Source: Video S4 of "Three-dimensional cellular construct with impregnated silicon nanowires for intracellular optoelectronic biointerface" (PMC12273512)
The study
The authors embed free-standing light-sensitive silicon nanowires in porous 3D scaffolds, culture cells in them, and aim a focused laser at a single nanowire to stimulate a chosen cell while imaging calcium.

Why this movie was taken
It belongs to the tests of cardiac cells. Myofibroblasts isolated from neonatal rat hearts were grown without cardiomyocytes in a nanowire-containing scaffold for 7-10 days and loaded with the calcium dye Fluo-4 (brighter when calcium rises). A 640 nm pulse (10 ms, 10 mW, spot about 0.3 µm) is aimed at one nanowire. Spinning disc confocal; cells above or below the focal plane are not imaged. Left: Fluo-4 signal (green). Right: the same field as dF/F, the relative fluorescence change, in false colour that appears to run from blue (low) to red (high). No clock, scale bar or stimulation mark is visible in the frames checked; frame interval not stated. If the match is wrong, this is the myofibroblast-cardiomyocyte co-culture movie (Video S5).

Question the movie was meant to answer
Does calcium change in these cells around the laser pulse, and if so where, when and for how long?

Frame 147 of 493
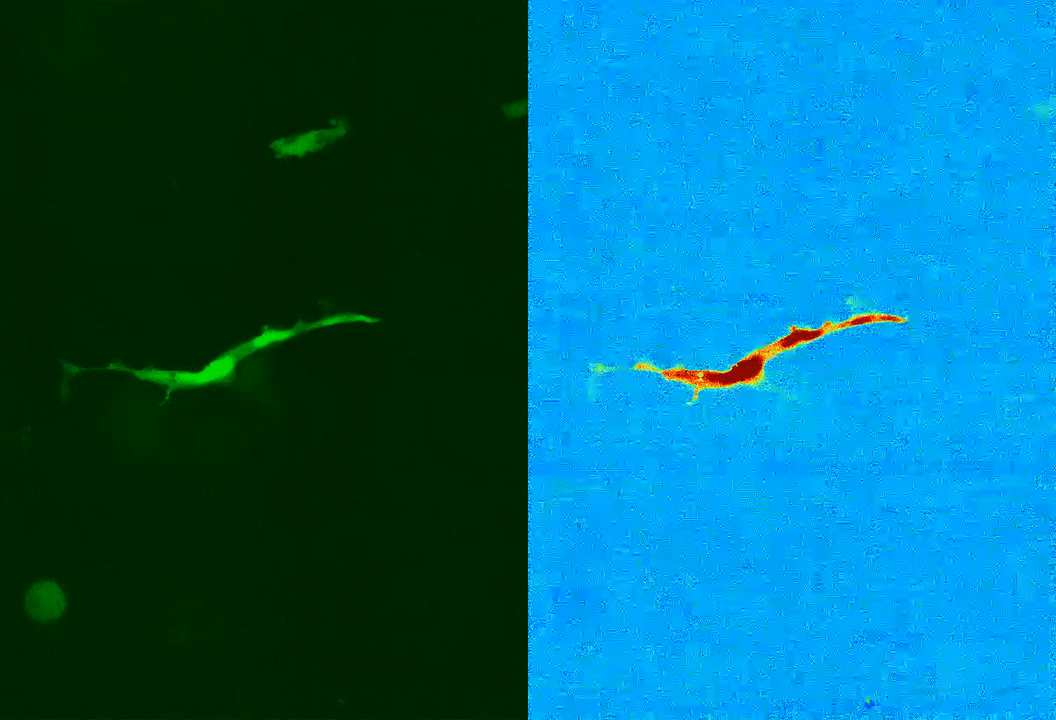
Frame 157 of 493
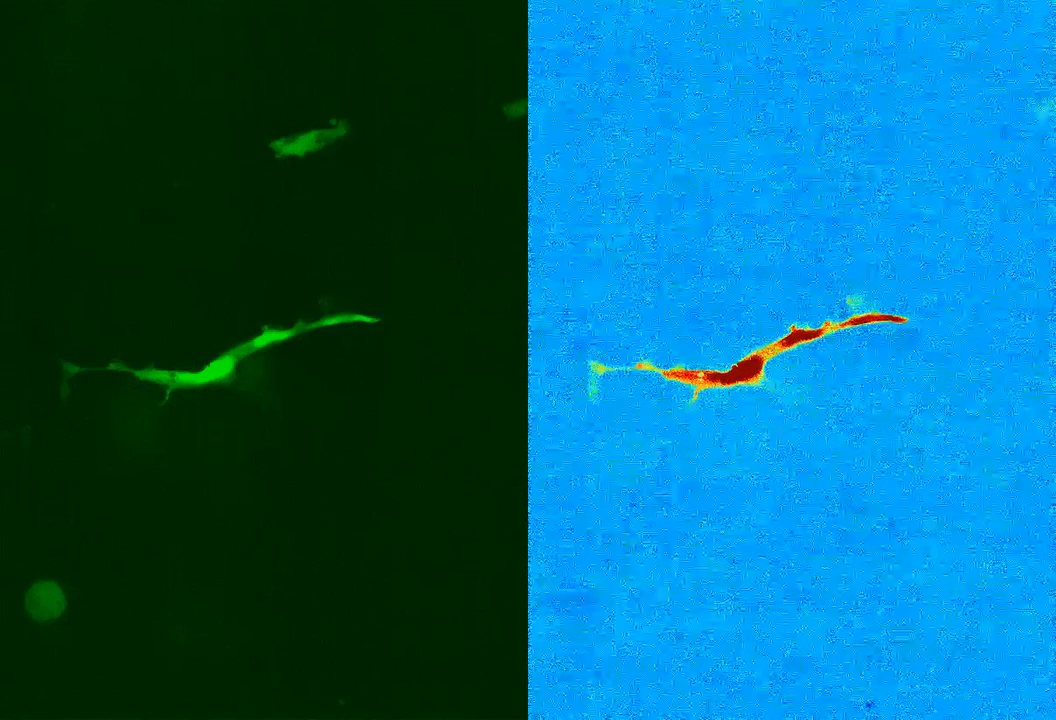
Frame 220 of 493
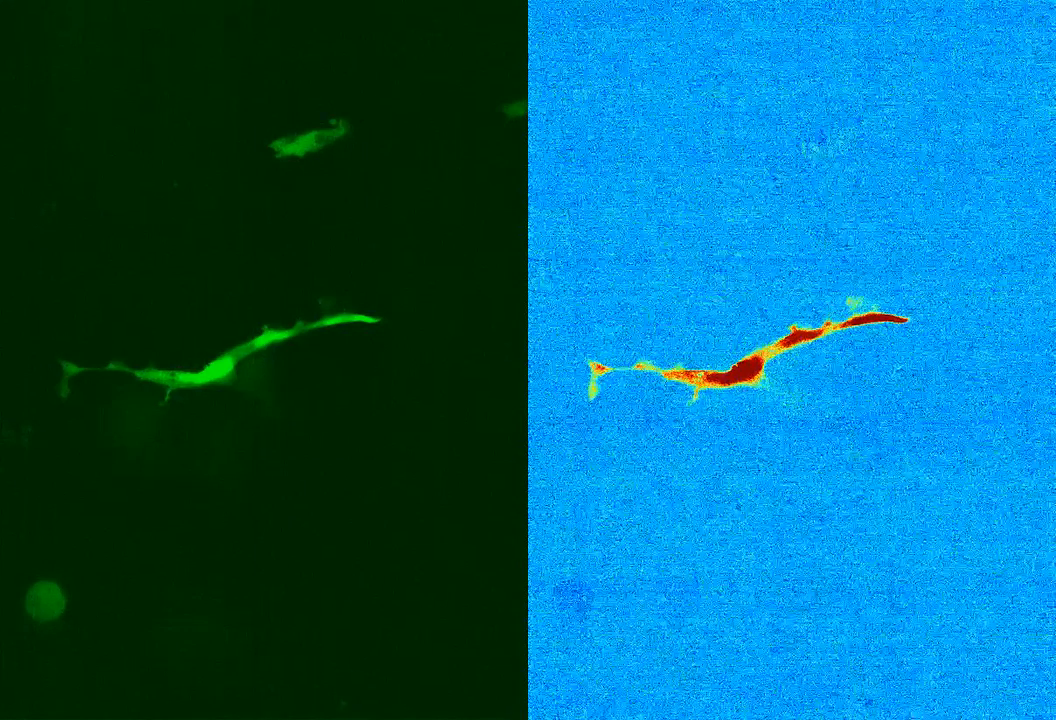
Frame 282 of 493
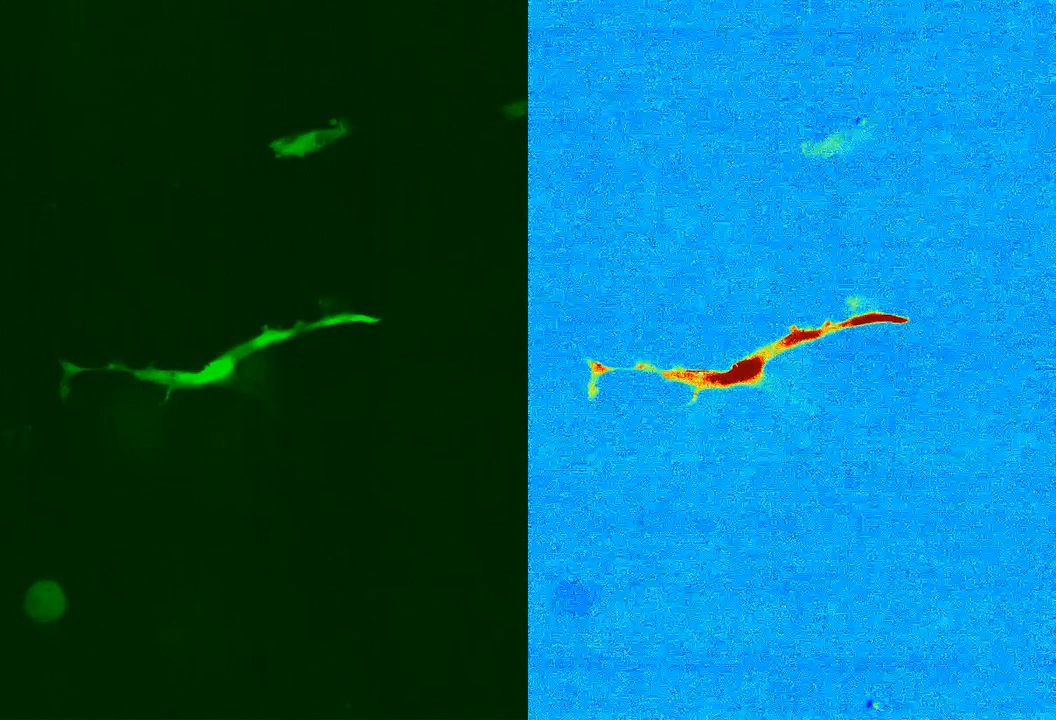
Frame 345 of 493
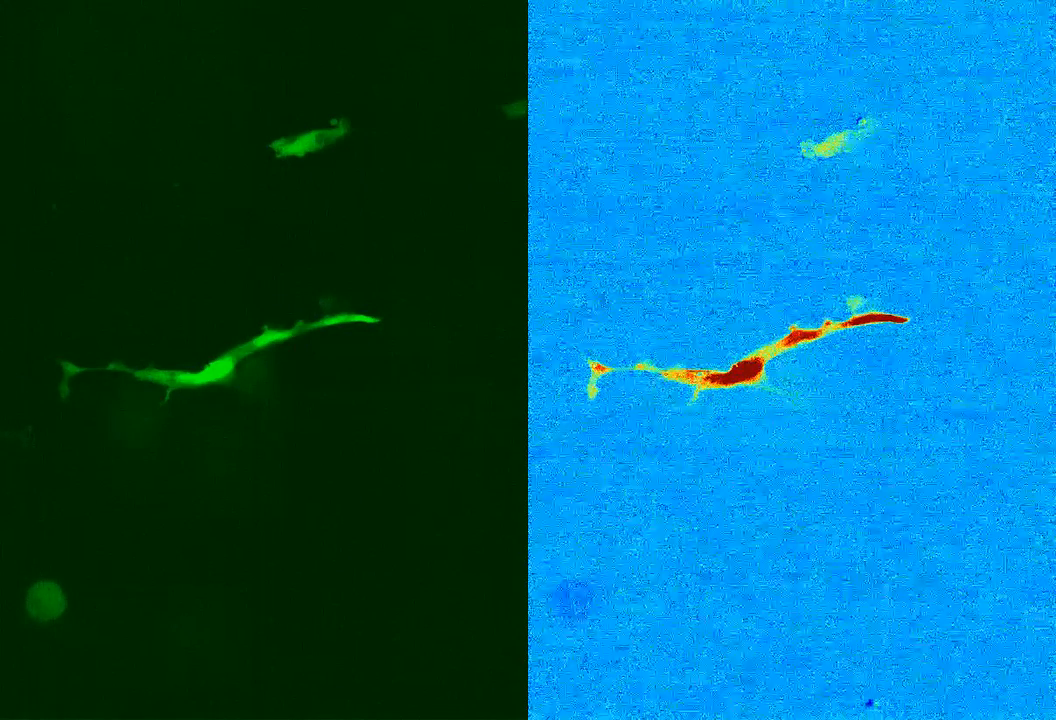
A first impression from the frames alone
Distal process becomes a second, separate calcium plateau, outlasting the segments that link it to the source. Seen: at frame 127 the distal process is only weakly raised. By 141-157 the highest signal lies within it rather than at its narrow base, and by about 200 most of it is saturated. It stays saturated to frame 493 while the swelling and connecting stretch decline. The earlier notes found it about a quarter above its feeding stretch after background subtraction. Known: passive diffusion from a single source with uniform removal cannot hold a far end above the segment feeding it. Inference: local store release or entry in this process, weak pumping there, or more surface per volume for store-operated entry. One cell may hold two independently regulated calcium domains. Local differences in dye or background remain a concern.

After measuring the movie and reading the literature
Cell tip stays bright while middle fades
In the one cell filmed, the thin far end of a heart myofibroblast lights up late after a laser pulse and stays bright while the middle fades, but a single spreading calcium rise seen with an uncalibrated dye fits this as well as a separate calcium source in that end does.

Decisive tests cannot be run here: no calibrated calcium, no block of release or entry, no cutting of the link, and only one stimulated cell (1 of 1) with a bright long process. The cause is therefore untested.

What is seen: a laser pulse aimed at a nanowire in the body of an elongated myofibroblast raises calcium signal there, then along both arms. The far right process rises late (half-maximum at frames 135-154, against 84 near the soma) and stays bright while the middle fades. On unclipped pixels, late signal is 0.65 and 0.72 of the frame-245 value in the link and swelling, 0.84 in the narrow link, 0.82-0.86 in the inner process and about 1.0 in its outer part. Stricter exclusion of bright pixels raises the outer values to 1.02-1.09. That speaks for the reader and against a pure display artefact, though only 21-26 pixels remain.

The separateness is exaggerated. The green panel clips, and the colour panel behaves like absolute brightness change, so a narrow link with little dye looks cold. Divided by baseline, the gap becomes a smooth outward rise; at frame 141 the profile still falls from base to tip, as expected for supply from the soma. The base fades in step with its feeder, and the opposite arm's tip also holds better than its stem (0.90 against 0.77).

The reader argued that passive spread cannot hold a far end above its feeder. That is true of concentration, but brightness of one uncalibrated dye is not concentration. With free gain per segment, diffusion plus a saturating dye fits timing to 5.45%. Adding release only in the proximal arm gives 3.6%, everywhere 3.75%, only in the distal process 4.1%; weak distal pumping adds nothing. Release somewhere is mildly favoured, a distal-only source is not. Against my reading: all these fits need contrast per resting brightness to rise four- to six-fold outward, which I cannot measure, and with a common gain diffusion fails.

Fig 6B already plots this process as a delayed plateau below the source, falling about 14% against about 11%; link and swelling are not plotted. Figs 5, S4 and S8 add nothing on this. No other movie can test it. Nearest outside work is slower recovery near an injured cardiac cell, between cells, and distal release by tunnelling in HeLa cells; a ratiometric neuron study found lower amplitude in thin processes.

Verdict: a real retention gradient in one cell; two independent calcium domains are neither shown nor excluded.

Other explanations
1. Distal calcium domain regulated on its own (local release, entry or weak pumping), as the reader proposes. FOR: outer distal and tip retention 0.98-1.01, rising to 1.02-1.09 on stricter pixels, against 0.65-0.84 upstream; release confined to the distal process improves the no-source fit from 5.45 to 4.1%. AGAINST: release confined to the proximal arm fits better (3.6%); weak distal pumping adds nothing; few pixels (21-64); the base tracks its feeder; the left tip is similar; the paper's trace declines about 14%. About 12%.
2. Display only (clipping, colour cap, thickness). FOR: clipping and dF colouring shown. AGAINST: retention survives, and grows, with strict exclusion of bright pixels. About 3% as the whole cause.
3. Axial focus shift, contraction or dye loss dimming the middle. FOR: edge dipoles at frame 75, before the pulse. AGAINST: no lateral shift; profiles keep place and width while fading. Axial shift and dye loss untested. About 10%.

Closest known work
Nearest: PMC12273512 (source, opened), same cell, distal plateau already plotted. Left as new: the comparison with the unplotted swelling and link, in one cell.
PMC7771078 (opened, passages): laser-injured cardiac cells with Fluo-4. Same: laser-started spread, slower recovery in near than far cells. Differs: between cells in 2D; sustained in myocytes, transient in fibroblasts.
PMC6060099 (opened, passages): calcium tunnelling through the ER to distal release sites. Same: a possible mechanism. Differs: HeLa, store-depletion protocols.
PMC9795003 (opened, passages): Fura-2 in neurons. Same: compartments differ in timing and amplitude. Differs: thin dendrites rose faster with lower amplitude, opposite to this apparent gradient.
PMC7957061 (title and opening only): fluctuations in thin astrocyte processes; different cell and trigger.

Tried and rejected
Dark-red area as calcium: that colour follows absolute dF. Flat green plateaus: partly clipped. Clipping as cause of the retention: rejected by stricter limits. Linear diffusion with free gains: 5.0% rms but over 100-fold gain increase, not credible. One common gain: diffusion fails. Weak distal pumping: no improvement. Distal-only release: 4.1%, worse than proximal-only at 3.6%. Lateral drift and bleaching: too small. mmc3 process: too dim.

